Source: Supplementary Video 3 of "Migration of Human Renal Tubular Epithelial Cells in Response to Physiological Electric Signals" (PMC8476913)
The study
The authors apply small direct-current electric fields to cultured human renal epithelial cells, as single cells or as scratched monolayers, record them by time-lapse microscopy, and test whether the field affects their movement and which signalling pathways are involved.

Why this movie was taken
It belongs to the wound experiment. A confluent monolayer of HK-2 cells (human renal proximal tubular line) was scratched with a pipette tip, leaving a cell-free gap (mean width in the study about 600 µm) between two cell sheets. It is a single greyscale transmitted-light view with no fluorescent marker. The printed arrow runs from + (anode, left) to − (cathode, right) and gives the field, 200 mV/mm, across the wound. The left sheet's edge therefore faces the cathode and the right sheet's edge faces the anode. No inhibitor is mentioned. The recording covers 6 h; the methods state one image every 5 min, but the file's frame count does not clearly match this. No clock or scale bar is visible in the frames supplied.

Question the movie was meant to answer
How does each wound edge behave over time in the electric field, and do the two edges differ?

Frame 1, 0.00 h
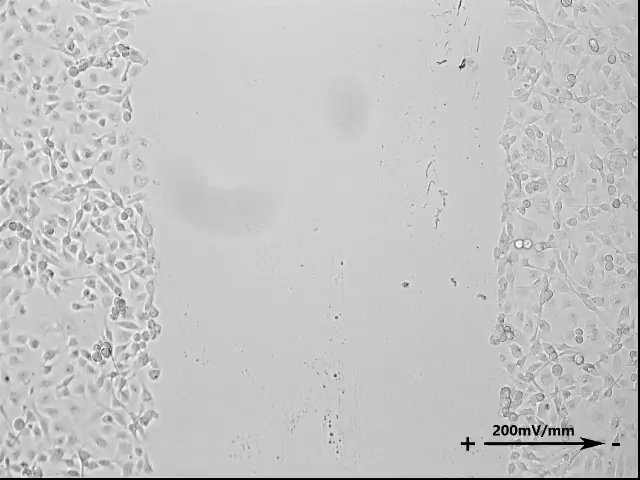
HK-2 cells derive from the human proximal tubule, whose epithelium must reseal after injury by spreading and crawling over denuded surface. In other epithelia, losing neighbours frees edge cells to extend Rac- and actin-driven lamellipodia into the gap, pulling followers through cell-cell junctions. Wounding an ion-transporting epithelium also short-circuits its transepithelial potential, creating a field whose cathode lies at the wound, so both margins normally receive an electrical cue pointing inward. Here the imposed field runs one way across the whole gap. For the anode-side sheet, moving toward the cathode means entering the wound; for the cathode-side sheet, it means retreating from it. The experiment therefore asks whether the field can reinforce the free-edge cue at one margin and oppose it at the other, perhaps by redistributing charged membrane proteins or biasing PI3K-type signalling, neither of which is visible here.

At this starting point neither sheet has begun closing the wound. Both margins are fairly straight, and the gap holds only scrape residue. Rounded, clumped cells along the edges were probably loosened by the tip, and broad lamellipodia are not evident. Behind them, spindle-shaped and polygonal cells point in mixed directions with pale patches between them that may be bare or covered by very thin cells, especially in the anode-side sheet, so cohesion may be loose and cells may move partly as individuals.

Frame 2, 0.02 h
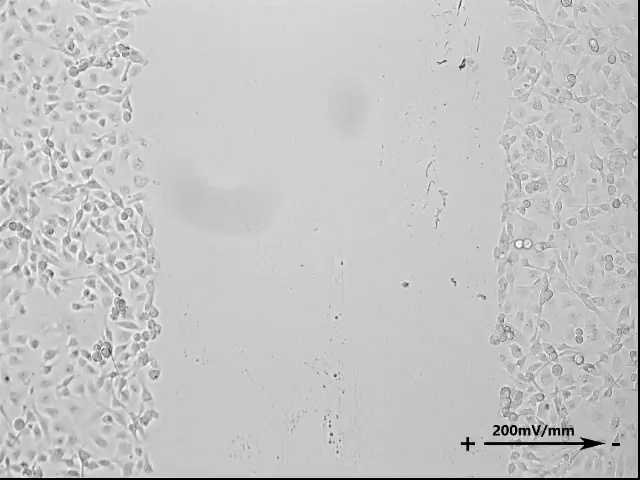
No biological time has passed between these two frames: they repeat one exposure, so identical margins, rounded clumps and spindle-shaped cells say nothing about whether either HK-2 sheet has begun to respond. Polarity signalling could already be shifting inside the cells, since in other cell types field responses can begin within about a minute (PMC6036678), while directed crawling at tens of micrometres per hour takes longer to show; transmitted light would not reveal that signalling in any case.

The pair therefore only fixes the baseline: two fairly straight, ragged margins, loosely seated rounded cells along both, and no broad protrusions into the gap. Whether the field or fluid flow can sweep the loose cells along, and whether the two edges differ, must be judged from the next real exposure.

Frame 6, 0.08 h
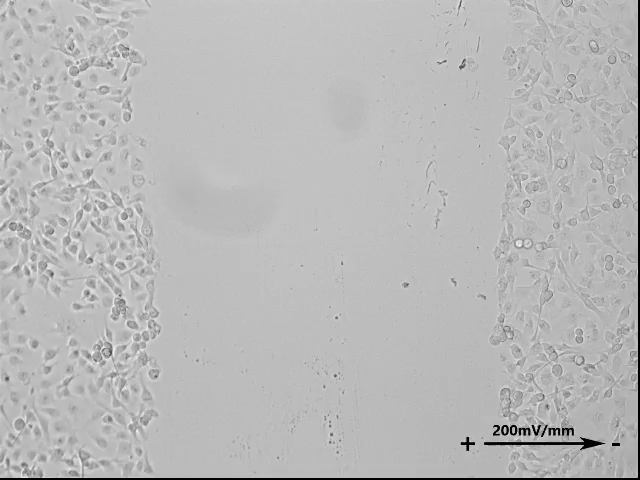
Neither HK-2 sheet has started closing the wound, and the two margins do not yet differ, but one cell has already let go. Just behind the lower anode-side margin, a long, flat spindle cell has pulled in to a compact oval about half its former length, probably because its end adhesions failed and actomyosin tension drew the cell together. It shortens toward the end nearest the wound, which is also the cathodal end, but one cell released from a freshly scraped layer cannot show a field preference. The other edge cells, the rounded clumps and the long spindle cells in the cathode-side sheet keep essentially the same places relative to the residue fixed in the gap. No broad lamellipodia reach into the gap from either side.

This is a fresh exposure, taken about five minutes after the first, so the stillness is real evidence: the field is not dragging even the rounded, loosely seated cells toward one electrode. Any directional response will therefore probably have to be built by the cells, through polarised signalling, actin assembly and new adhesions.

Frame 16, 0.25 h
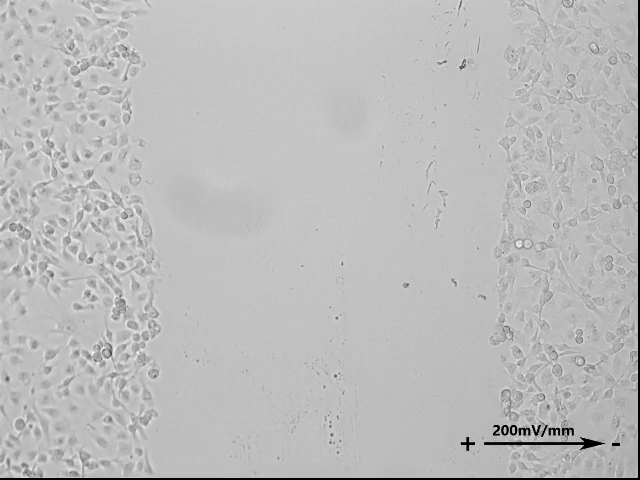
Neither HK-2 sheet has started to advance, but individual cells are clearly adjusting their shape and grip. At the anode-side margin, a flattened cell beside the upper rounded clump has drawn in its gap-facing border, and two loosely attached edge cells lower down sit very slightly farther back from the wound. At the cathode-side margin, the clumped cells shift a little against one another, while the long spindle cells behind them keep their anchorage.

These are probably local cycles of protrusion and actomyosin retraction by cells still recovering from the scrape. Retraction at the anode-side edge runs against cathodal migration, but a few cells over ten nominal minutes cannot establish a field preference. The cells are therefore mechanically active before either margin travels, which supports the earlier suggestion of remodelling in place. Whether polarity is becoming aligned with the field remains unseen.

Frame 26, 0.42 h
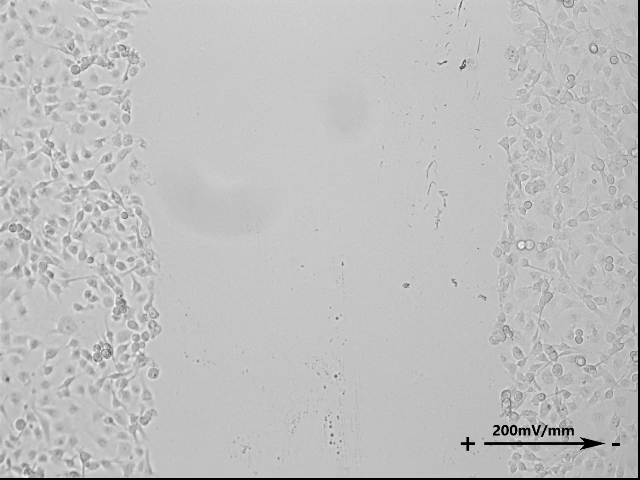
Neither HK-2 sheet is closing the wound, and the clearest change is loss of edge cells rather than spreading. At the upper anode-side margin, two edge cells that were broad and distinctly outlined collapse into small, dark remnants, and a faint, clear vesicle appears on the wound side of each. This fits membrane failure and blistering after scrape damage: the cortex shrinks while a fluid-filled bleb swells out. Just behind them, two cells take opposite courses, one rounding up and the other stretching into a spindle, so adhesion is being remade as well as lost. In the large pale patch farther back, a granular disc comes into view, perhaps the nuclear region of one very thin cell.

In the cathode-side sheet, the long spindle cell keeps its place, but a cell lying against its upper end draws in a long process and becomes ragged. Just behind that margin, the bright rounded pair and its neighbour drift very slightly toward the cathode while nearby attached cells stay put. That could be cell-driven or a small passive displacement of loosely held cells. The margin itself does not measurably retreat, so a difference between the edges is still not established.

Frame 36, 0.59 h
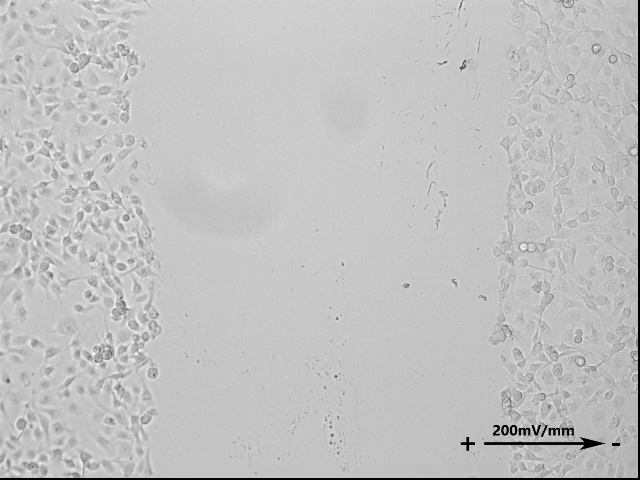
Neither HK-2 sheet is advancing yet, but a cell in each has abruptly lost its normal surface. Just behind the lower anode-side margin, a slender cell becomes more compact and within the last few minutes breaks into a knobbly, granular outline while its neighbours hold their shape. Membrane blebbing is the likely process: actomyosin contraction pushes cytoplasm out wherever the cortex lets go of the membrane. In the cathode-side sheet, the ragged cell against the long spindle's upper end contracts into a dark, knobbly ball in the same interval. This could be early apoptosis after scrape damage, or a transient bout of blebbing. Whether the cells fragment or respread will tell, and its appearance in both sheets argues against an effect of facing one electrode.

The collapsed cells at the upper anode-side margin remain small, dark remnants, and the clear vesicle beside one has enlarged. The bright rounded pair in the cathode-side sheet creeps slightly farther toward the cathode, whereas a rounded cell in the anode-side sheet shifts slightly the other way, arguing against uniform drag. The gap-facing margins still do not differ measurably.

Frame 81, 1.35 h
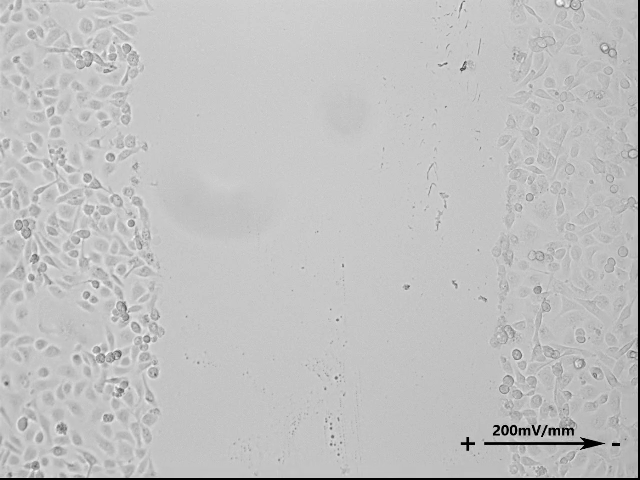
The HK-2 sheets are rebuilding themselves from within before closing the wound. Over this 45 minutes many spindle-shaped cells behind the anode-side margin shorten and flatten into broader, polygonal neighbours, and several gaps between them narrow, though the large pale patch persists. Renewed adhesion and cell-cell contact after the scrape probably drive this; the field need not be involved, because cathode-side cells flatten too.

The knobbly cell near the lower anode-side margin compacts and becomes granular again without respreading, and a second cell farther back turns knobbly and stays so. Persistent blebbing makes cell death likelier than recovery. The two collapsed edge cells higher up remain as small, fixed remnants, which confirms that they were lost.

Rounded clumps loosen and rearrange: one anode-side cluster opens into a row, and the cathode-side pair shifts toward the cathode. Any net movement of either margin stays within about half a per cent of the gap width, too little to call directed migration.

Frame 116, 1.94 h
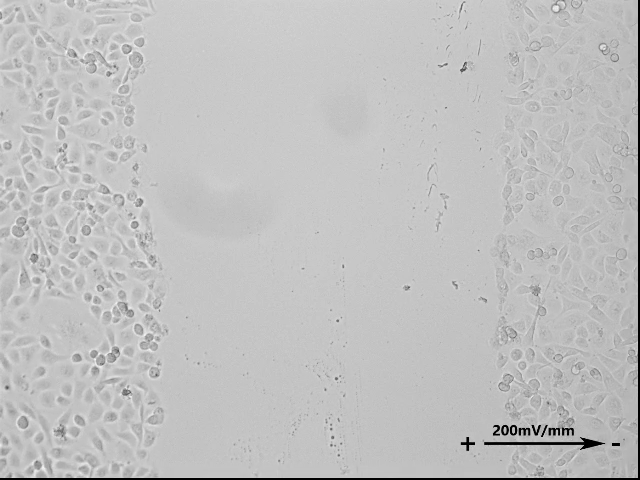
Both HK-2 margins are now starting a slow inward creep, even while individual cells are still being lost. Measured against the fixed residue, the anode-side margin gains a little under one per cent of the gap width, about a quarter of a rounded-cell diameter, and cells just behind it drift the same way; the cathode-side margin gains roughly half as much, against the expected cathodal bias. Free-edge spreading is the simplest cause, because it points inward at both edges.

The knobbly cell near the lower anode-side margin collapses into a small, dark, ragged body, and its granular neighbour farther back also fails to respread, strengthening the case for death, probably apoptosis. The dark ball behind the cathode-side margin turns similarly ragged, so damage is not confined to one side of the field. In the cathode-side sheet, two rounded doublets flatten into pairs of polygonal cells, so they are respreading, perhaps as daughters of earlier divisions.

The persistent pale patch in the anode-side sheet has a granular centre, so it is probably a very large, thin cell. Attached cells keep mixed orientations.

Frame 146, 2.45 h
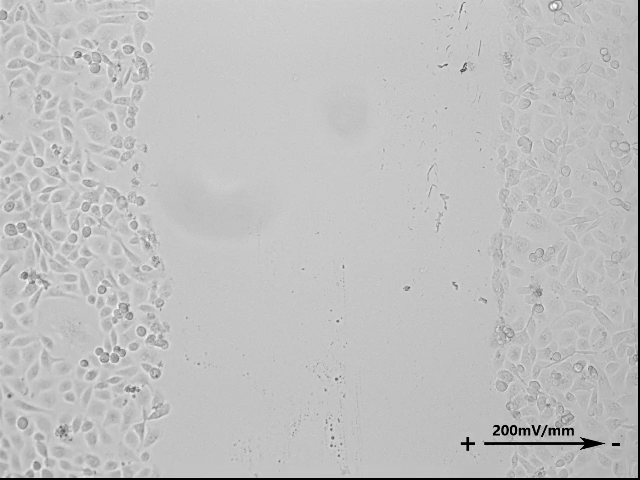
The HK-2 sheets now advance slowly from both sides while they continue to clear dead cells. The anode-side margin gains about one per cent of the gap width, a third of a rounded-cell diameter, in its upper and lower parts; its upper-middle stretch, where the collapsed remnants sit, stays put. Most cells behind that margin drift toward the gap and the cathode, while a few hold still or shift the other way. Free edge and field both point inward here, so their effects cannot be separated.

The ragged body near the lower anode-side margin breaks into a row of granules, the strongest support yet for apoptotic fragmentation. Farther back, a dark, compact cell holds its form for most of the interval, then abruptly gives way to a string of blebs or fragments.

In the lower cathode-side sheet, several rounded edge cells take on flatter, wedge-like shapes, probably regaining adhesion. That margin also creeps inward, by a little over half as much, and most cells behind it move with it toward the anode. This is opposite to a cathodal bias, so at this edge the free-edge cue probably outweighs the field.

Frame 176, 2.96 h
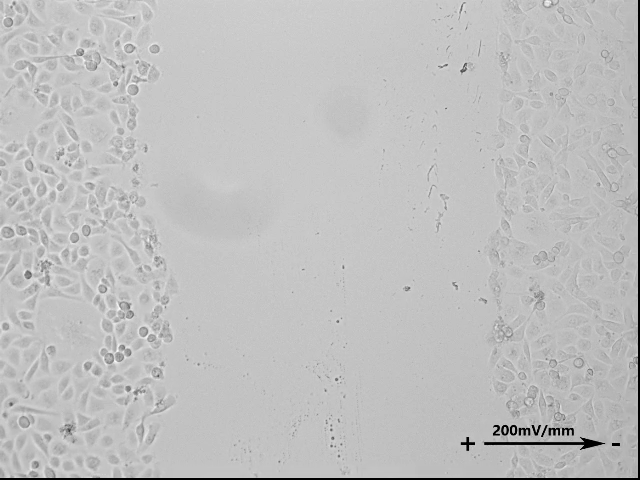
Both HK-2 margins keep advancing, at similar speed in this interval, and the first clear leaders appear at the anode-side edge. Midway down that edge, a thin, pale projection reaches gradually into the gap, probably a lamellipodium driven by branched actin. Lower down, a wedge-shaped cell extends the same way as it pulls apart from a neighbour it had crossed, and an upper rounded cell also creeps outward. Only the upper-middle stretch, with its dead remnants, hardly moves. Free edge and field both favour this direction, so the field's share is unresolved.

The cathode-side margin also gains nearly one per cent of the gap width, and almost all its trackable edge points move toward the anode, as its cells flatten and bulge into the gap. That is the reverse of the retreat cathodal migration would predict. Behind the edge behaviour is mixed: a rounded cluster drifts toward the cathode, a doublet the opposite way.

Deeper in the anode-side sheet, a pale cell rounds up beside the dark, blebbed one, then becomes a bubbly mass, while a compact dark body persists. Two cells may therefore be dying there.

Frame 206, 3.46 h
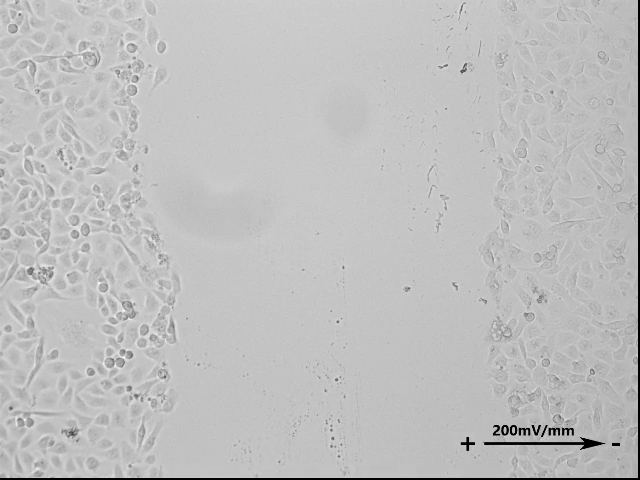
The anode-side HK-2 edge now pulls ahead, gaining about half a rounded-cell diameter (over one and a half per cent of the gap) while the cathode-side edge slows to well under one per cent. At the anode-side margin, a compact upper cell opens into a thin fan and parts from the sheet, the pale cell midway down extends farther, and a rounded group below it flattens into a wedge, as expected when actin-driven protrusion and new adhesions replace rounding. An upper rounded cell keeps creeping outward.

At the cathode-side margin, a slender upper cell stretches out ahead of its neighbours, and a dark rounded cell farther down, behind the edge, travels about its own diameter or slightly more toward the anode. Strong single-cell movement against the field shows that other cues can still prevail locally, while the bubbly edge clump persists without recovering.

Low in the anode-side sheet, a large rounded cell becomes two smaller ones within about five minutes and the pair persists, strong evidence of mitosis. It had stayed round since the start, so its division may have been delayed by weak adhesion or stress. The dark body joins its blebbed neighbour without recovering.

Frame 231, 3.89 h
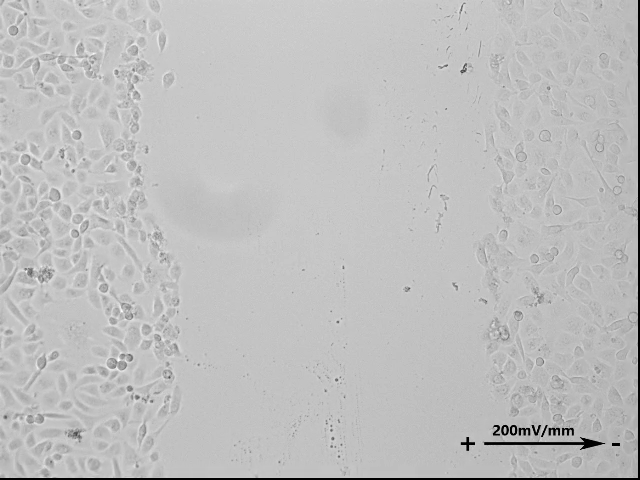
Protrusion has become whole-cell migration for at least one HK-2 cell. The upper anode-side cell that had spread into a fan and parted from the sheet moves nearly its own width farther into the wound and compacts into a teardrop, as expected when actomyosin contraction releases the rear and draws the body forward. A rounded cell above it elongates but gains little ground. Free edge and field still point the same way here.

Advance at that edge remains fragile: lower down, the wedge-shaped cell narrows and is replaced by a bubbly clump. Behind the upper margin, a large vacuolated cell with a long process abruptly breaks into granules, probably by dying. Even so the margin as a whole gains nearly one per cent of the gap.

The cathode-side margin again fails to retreat. Its middle bulges slightly farther into the gap, and the dark rounded cell behind it travels another diameter or so toward the anode, about as far as the teardrop cell goes the other way. Two cells newly rounded deeper in that sheet may be entering mitosis, but neither visibly divides. Both edges therefore move inward, the anode-side one about twice as fast.

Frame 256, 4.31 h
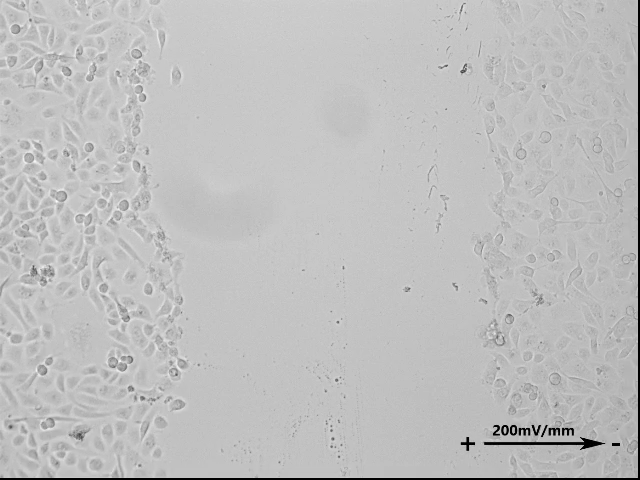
Both HK-2 sheets are now flowing into the wound as loose collectives, with single cells breaking out at the anode-side margin. Behind each edge, more than nine in ten trackable points move inward: cathodally in the anode-side sheet and, somewhat more slowly, anodally in the cathode-side sheet. This mirror-image flow is what a free-edge cue predicts, with at most a modest field bias on top.

Near the lower anode-side edge, a cell stretched along the margin by a long tail broadens into a triangle, then abruptly becomes a compact oval projecting into the wound. Its body gains little ground, so this is mainly rear release and repolarisation, probably by adhesion disassembly and actomyosin contraction. Just above it, a small wedge-shaped cell advances past the bubbly edge cells. The solitary upper cell keeps travelling cathodally even without obvious sheet contact, so it does not need neighbours pushing it.

The cathode-side middle still bulges slightly into the gap, and the dark rounded cell behind it shifts farther toward the anode. The field does not override local wound or crowding cues there; the edges differ in speed and single-cell escape, not in direction.

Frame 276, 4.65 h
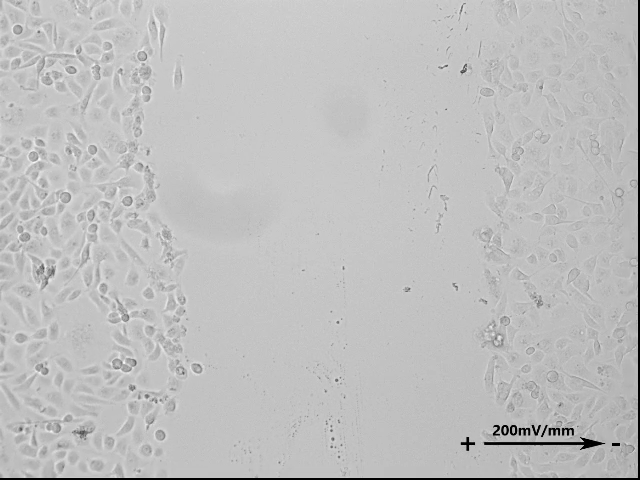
The anode-side HK-2 sheet keeps drifting cathodally together, now by about a quarter of a rounded-cell diameter in twenty minutes relative to the fixed residue in the gap, and cells far from the edge move almost as fast as those near it. Even the dead clusters shift, so neighbours may be carrying them. The clearest escape is a rounded edge cell low in the sheet, which steps out by more than its own diameter without visibly flattening, perhaps crawling on weak adhesions or being pushed.

Other leaders falter. The oval cell that projected near the lower margin draws back, so its rear release did not commit it to migration. The solitary upper cell gains little ground and lengthens across the field, as many cell types do in electric fields, though parallel edge cells suggest other cues could contribute.

The cathode-side sheet, by contrast, slows: its inward flow roughly halves, and the middle bulge shrinks as its lead cells turn bubbly, probably local failure rather than retreat; a rounded cell below still edges anodally. In the lower anode-side sheet, a rounded cell becomes two, probably by mitosis.

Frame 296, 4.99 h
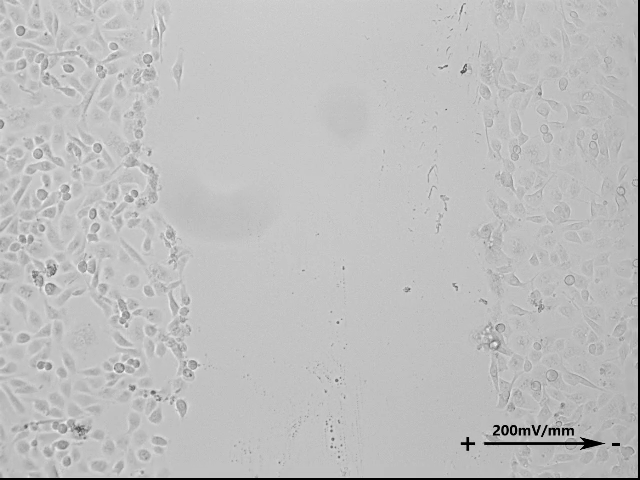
The anode-side HK-2 sheet keeps drifting cathodally, but leadership at its margin changes hands. Many cells, including some well behind the edge, gain about a quarter of a rounded-cell diameter, while the fixed residue, one lower dead clump and parts of the margin stay put, so the movement is not uniform. The best leader now is a leaf-shaped cell low on the edge, which advances steadily by about its own width, consistent with repeated protrusion and adhesion. The rounded cell I called the clearest escape falls back against its neighbour early on, so it was not committed migration. The solitary upper cell stalls, still lengthened across the field.

Deeper in that sheet, two large rounded cells become doublets, probably by mitosis, while two spindle cells come together and round up against each other, probably releasing their adhesions.

The cathode-side margin shows no coherent retreat: a rounded cell beside the bubbly clump shifts anodally, while a spindle edge cell just below shifts slightly cathodally. Behind it, the earlier anodal flow has nearly ceased. Collective cathodal bias is therefore clearest where the wound cue agrees.

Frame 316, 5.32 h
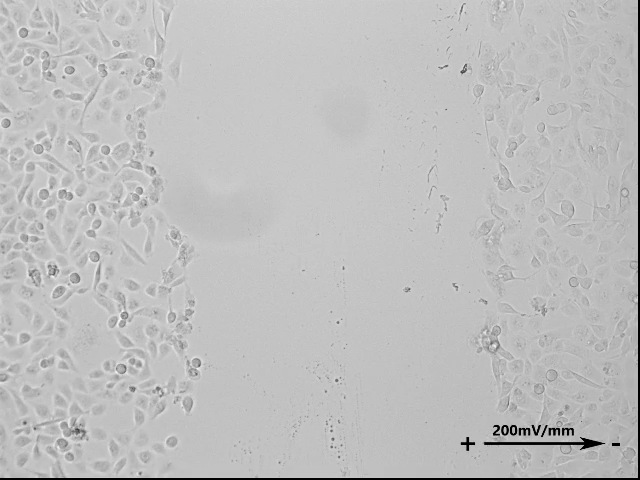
HK-2 cells in the anode-side sheet keep gaining ground toward the cathode, through a sheet-wide drift with single-cell crawling cycles on top. The clearest mover, near the lower margin, stretches cathodally and then abruptly gathers at its front, ending about one body width ahead. This fits protrusion followed by rear release. The leaf-shaped leader and the rounded pair above it also creep outward, but the solitary upper cell flattens, shortens and slips slightly toward the sheet, weakening my suggestion of sustained alignment across the field.

Higher on that margin, a wedge-shaped edge cell rounds up on a long, thin stalk, probably a retraction fibre, and moves along the wound. Farther back, the two spindle cells that had just met and rounded separate quickly in opposite directions; they were neighbours rather than daughters, so this may be repulsion on contact.

The cathode-side sheet now divides its response: its inward advance has almost stopped, several interior cells shift slightly cathodally, while an upper edge cell rounds and pushes into the gap. The free-edge cue may therefore counter the field mainly at the margin.

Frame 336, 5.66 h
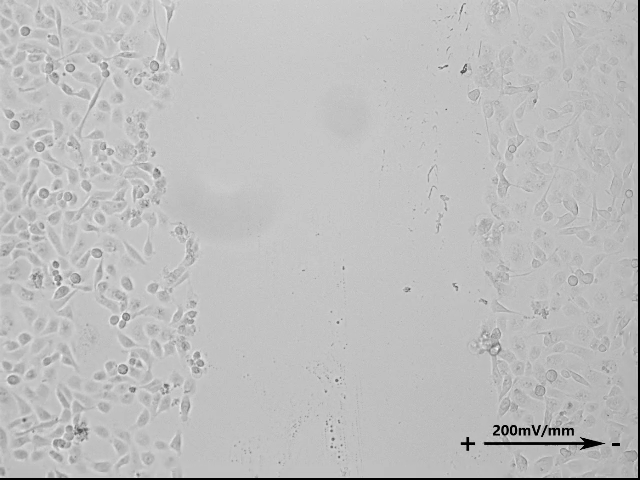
Cell death keeps undermining the leading places at the anode-side margin, even as the HK-2 sheet behind edges slightly farther toward the cathode. Low on that edge, the upper cell of the rounded pair I described creeping outward breaks abruptly into several small, round bodies that persist. More than two similar pieces suggest apoptotic fragmentation rather than ordinary mitosis. Farther back, one of the knobbly cells opens into a string of beads, probably separating apoptotic bodies. Loss is partly offset: in the upper part of that sheet a rounded cell lengthens and becomes two within about ten minutes, probably by mitosis.

The leaf-shaped leader narrows and stops gaining ground, while an oval cell below it advances about half its width and stretches along the margin. Leadership therefore remains transient. The stalked rounded cell shortens its tether and settles against edge neighbours, probably regaining adhesion.

In the cathode-side sheet, the rounded upper edge cell pushes farther into the gap, against the expected cathodal bias, but the margin as a whole no longer advances and cells behind it tend to shift cathodally. That margin still does not retreat as a unit.

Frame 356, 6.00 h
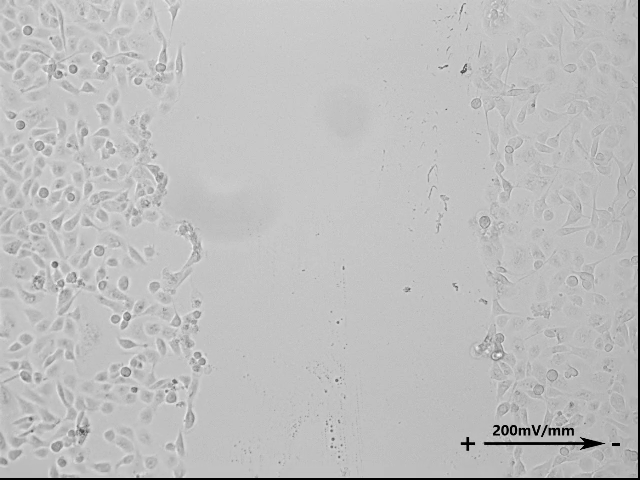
Six hours in, the wound is still wide open, and the two HK-2 sheets now behave differently. The anode-side sheet keeps its cathodal drift: more than nine in ten trackable points, deep as well as at the edge, move that way, by roughly a quarter of a rounded-cell diameter. Low on that margin, the leaf-shaped former leader slides along the wound, trailing a long process, rather than farther in, and the cell below it thins in the same direction. The solitary upper cell also lengthens across the field again. Edge geometry could guide all three. Behind them, a long spindle abruptly retracts, probably by adhesion release, and a large rounded cell becomes knobbly and fragmented, probably dying.

The cathode-side margin has stopped advancing, and cells behind it lean slightly toward the cathode, away from the wound. Its rounded upper edge cell becomes spherical and shifts along the edge; a second rounds up midway. Either could be entering mitosis or detaching. In the interior, the flat neighbours of a persistently round cell change shape without any division.

One edge thus still creeps inward while the other holds without retreating. Without a field-free comparison here, the field's contribution remains unproven.

